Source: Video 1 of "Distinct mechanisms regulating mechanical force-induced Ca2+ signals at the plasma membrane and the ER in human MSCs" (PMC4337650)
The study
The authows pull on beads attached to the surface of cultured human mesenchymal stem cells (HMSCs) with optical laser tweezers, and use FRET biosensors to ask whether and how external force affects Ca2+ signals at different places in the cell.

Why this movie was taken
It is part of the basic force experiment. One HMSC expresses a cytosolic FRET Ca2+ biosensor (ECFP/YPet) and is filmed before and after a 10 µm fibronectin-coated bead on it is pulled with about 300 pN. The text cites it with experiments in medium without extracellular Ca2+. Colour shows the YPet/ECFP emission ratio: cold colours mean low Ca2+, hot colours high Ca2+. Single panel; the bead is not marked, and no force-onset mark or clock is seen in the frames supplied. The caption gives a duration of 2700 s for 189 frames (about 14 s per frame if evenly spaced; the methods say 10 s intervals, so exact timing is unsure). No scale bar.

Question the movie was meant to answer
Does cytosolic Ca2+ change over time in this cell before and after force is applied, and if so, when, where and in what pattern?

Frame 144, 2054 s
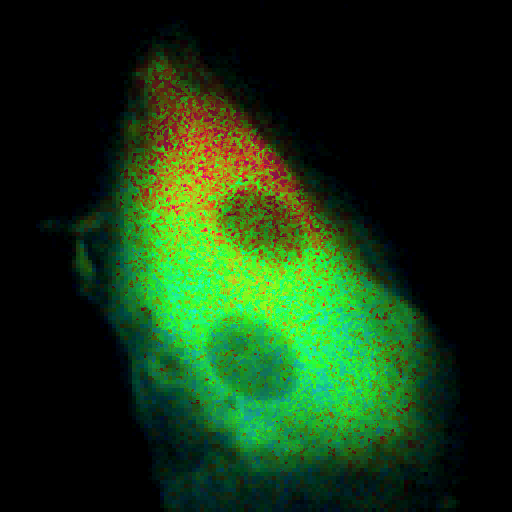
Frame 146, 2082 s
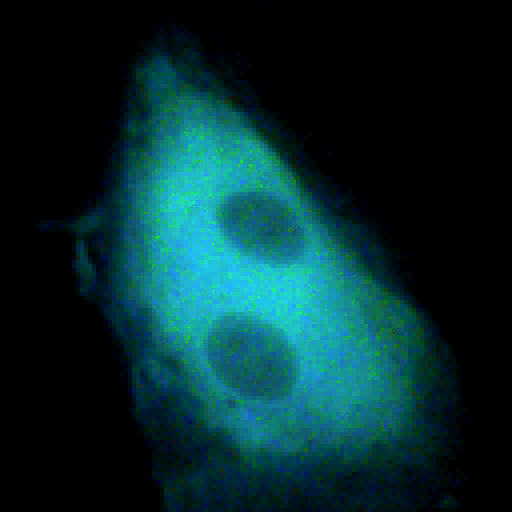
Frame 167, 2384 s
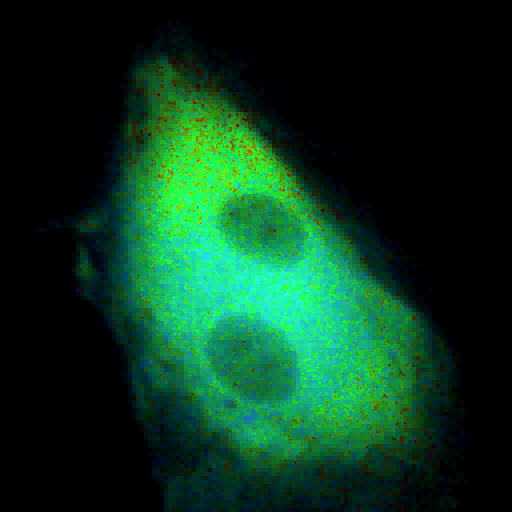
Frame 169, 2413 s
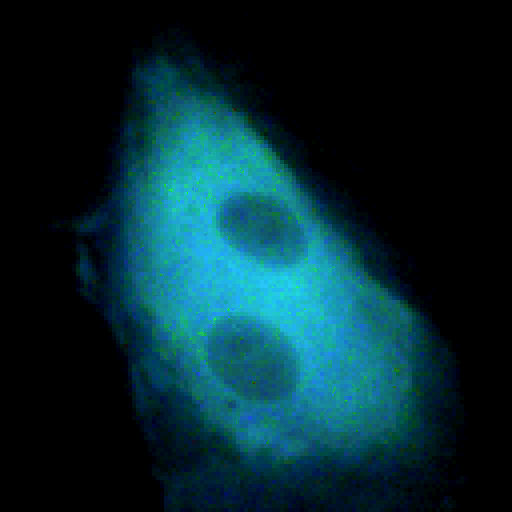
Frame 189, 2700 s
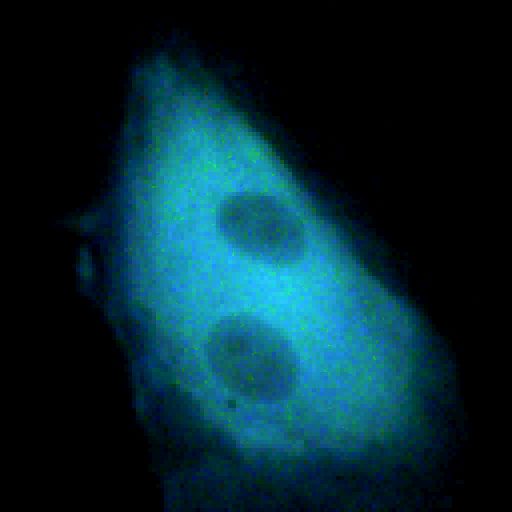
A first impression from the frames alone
Flank releases about every 30-60 s, but only some waves reach the pointed end: intermittent, roughly 2:1, conduction block inside one cell. Seen in the frames and notes: rises at 2039, 2111, 2169, 2255, 2355, 2441 and 2542 s reach the pointed end. Those at 2068, 2212, 2298, 2499 and 2571 s stay mainly at the flank, each following a full wave by about 29-58 s. Established knowledge: IP3 receptors and ER stores need time to recover after release. Inference: the flank recovers faster than the rest of the cell, so a fast pacemaker drives a slower follower, as in conduction block. This differs from simple whole-cell oscillation, because a cell-averaged trace would show alternating large and small spikes and hide the mechanism.

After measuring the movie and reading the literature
Some calcium waves die before crossing the cell
After a bead on one human stem cell was pulled, one edge of the cell released calcium 12 times in about six minutes, and 7 of these releases spread to the far tip while 5 died on the way, for a reason that this movie cannot settle.

What cannot be tested here comes first. The movie has one cell, 10 s sampling, a saturating colour scale and no ER signal, so the cause of wave failure is untested. The interval evidence is only borderline.

What is seen is clear. After the fibronectin bead on this binucleate stem cell is pulled, a patch on the right flank releases Ca2+ 12 times. Seven of the 12 raise the pointed end; five (145, 155, 161, 175, 180) leave it at or near baseline in that frame and the next. One of the five is weak (155), and one overlaps the previous wave (145); three are strong. Slow sampling explains this poorly, because all seven crossing waves left the tip raised for one or two samples and none of the five did. The first reader's observation therefore holds, with corrections: frames are 10 s apart, and the ratio is 12 to 7 in irregular order, not steady 2:1.

Does recovery decide the outcome? Failures came 20-40 s after the last full wave and successes after 40-70 s. Free shuffling gives p=0.002, and distance travelled rises with interval (Spearman 0.84). But a series in which failures never follow each other yields much of this order by itself. With that held fixed, p is 0.048, and between 0.010 and 0.063 under other reasonable codings. Source strength also differs: the flank is almost fully saturated in five of seven full waves and in none of the five failures, although sampling phase confounds this. So incomplete recovery is the leading account, about even odds, but I cannot say whether the path is refractory or the early release is weaker. A fast pacemaker with path-specific block, as proposed, is about one in five.

The flank lies in the direction of the pull in Figure 1C, yet the pre-force rise at 107 includes that edge. None of the three pre-force events was flank-only. Video 2 cannot test block.

The paper plots this cell's average with unequal spikes. In the text and figures I looked at, it does not show or discuss where releases start or stop. Several small spikes match partial waves here. Coexisting abortive and propagating waves are known from a model and the oocyte work it cites (PMC4300085), and local-to-distal spread from stretched stem cells (PMC4203723). What remains new is a count, 5 of 12 failing in one pulled cell: a new case of a known kind. Faster imaging with an ER sensor in many cells would test the cause.

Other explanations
1. Source strength: short-interval releases are smaller. FOR: flank saturated >90% in 5 of 7 full waves and 0 of 5 failures; 155 is weak. AGAINST: 161, 175, 180 reach flank 0.64-0.71, above 158 and 166 as sampled (0.62, 0.59); 165 starts low and crosses. Confounded with sampling phase and colour saturation. 0.25 as sole cause.
2. Chance abortive waves near threshold, no recovery rule. FOR: both kinds coexist at fixed parameters in a model (PMC4300085); no strict 2:1; p only 0.048-0.063 in most codings once alternation is fixed. AGAINST: free shuffle p=0.002-0.024, one coding p=0.010. 0.2.
3. Crossings missed between 10 s samples. AGAINST: all 7 full waves left the tip raised, 0 of 5 failures did. 0.04.
4. Artefact (display, shutter, motion): dim frames are 19 and 60, outside the span; quiet frames have at most 3% of area above threshold. 0.02.
5. Where it starts: the pull arrow in Figure 1C points from mid-cell towards the right flank, so force may set the site; but the pre-force rise at 107 includes the right edge, while that at 65-66 starts low and left. Cannot tell; compatible with all above.

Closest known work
Nearest: PMC4300085 (opened, passages read): model of abortive and propagating IP3R waves that coexist at fixed parameters; it cites Xenopus oocyte experiments. Same: waves that die near the start beside waves that cross. Differs: model, set by cluster spacing and pump strength; no rule by time since the last wave in the passages read.
PMC4203723 (opened, passages read): stretched hMSC, local rise near the probe spreads to the distal region. Same: cell type, FRET, local start and spread. Differs: needs extracellular Ca2+; no failed waves in the passages read.
PMC8063103 (opened, passages read): atrial myocyte model with failed inward propagation and alternans. Differs: RyR, paced.
PMC3967686 (opened): keywords gave no match.
Seen as abstracts only: PMC9855423, PMC5071909 (alternans, release refractoriness), PMC4288706, PMC7253181 (puffs to waves).
Left as new: 5 of 12 releases failing to cross in one force-stimulated MSC, with a borderline link to interval. Ten searches of open papers do not exclude an earlier report; older oocyte, hepatocyte and acinar work is mostly outside this set.

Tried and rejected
Strict 2:1 block: rejected, 12 releases to 7 crossings with two pairs of consecutive full waves. 14.3 s clock: rejected. My earlier use of p=0.002 as strong evidence: withdrawn, since holding the alternation fixed gives p=0.048-0.063 in four of five codings. My earlier claim that failed and successful releases are equally strong at the flank: withdrawn. Interval since any release: p=0.11. Missed crossings: unlikely. ER movie as replicate: cannot test. No wave speed given: crossing takes about one frame or less and the scale bar looks inconsistent with a 10 µm bead (by eye).

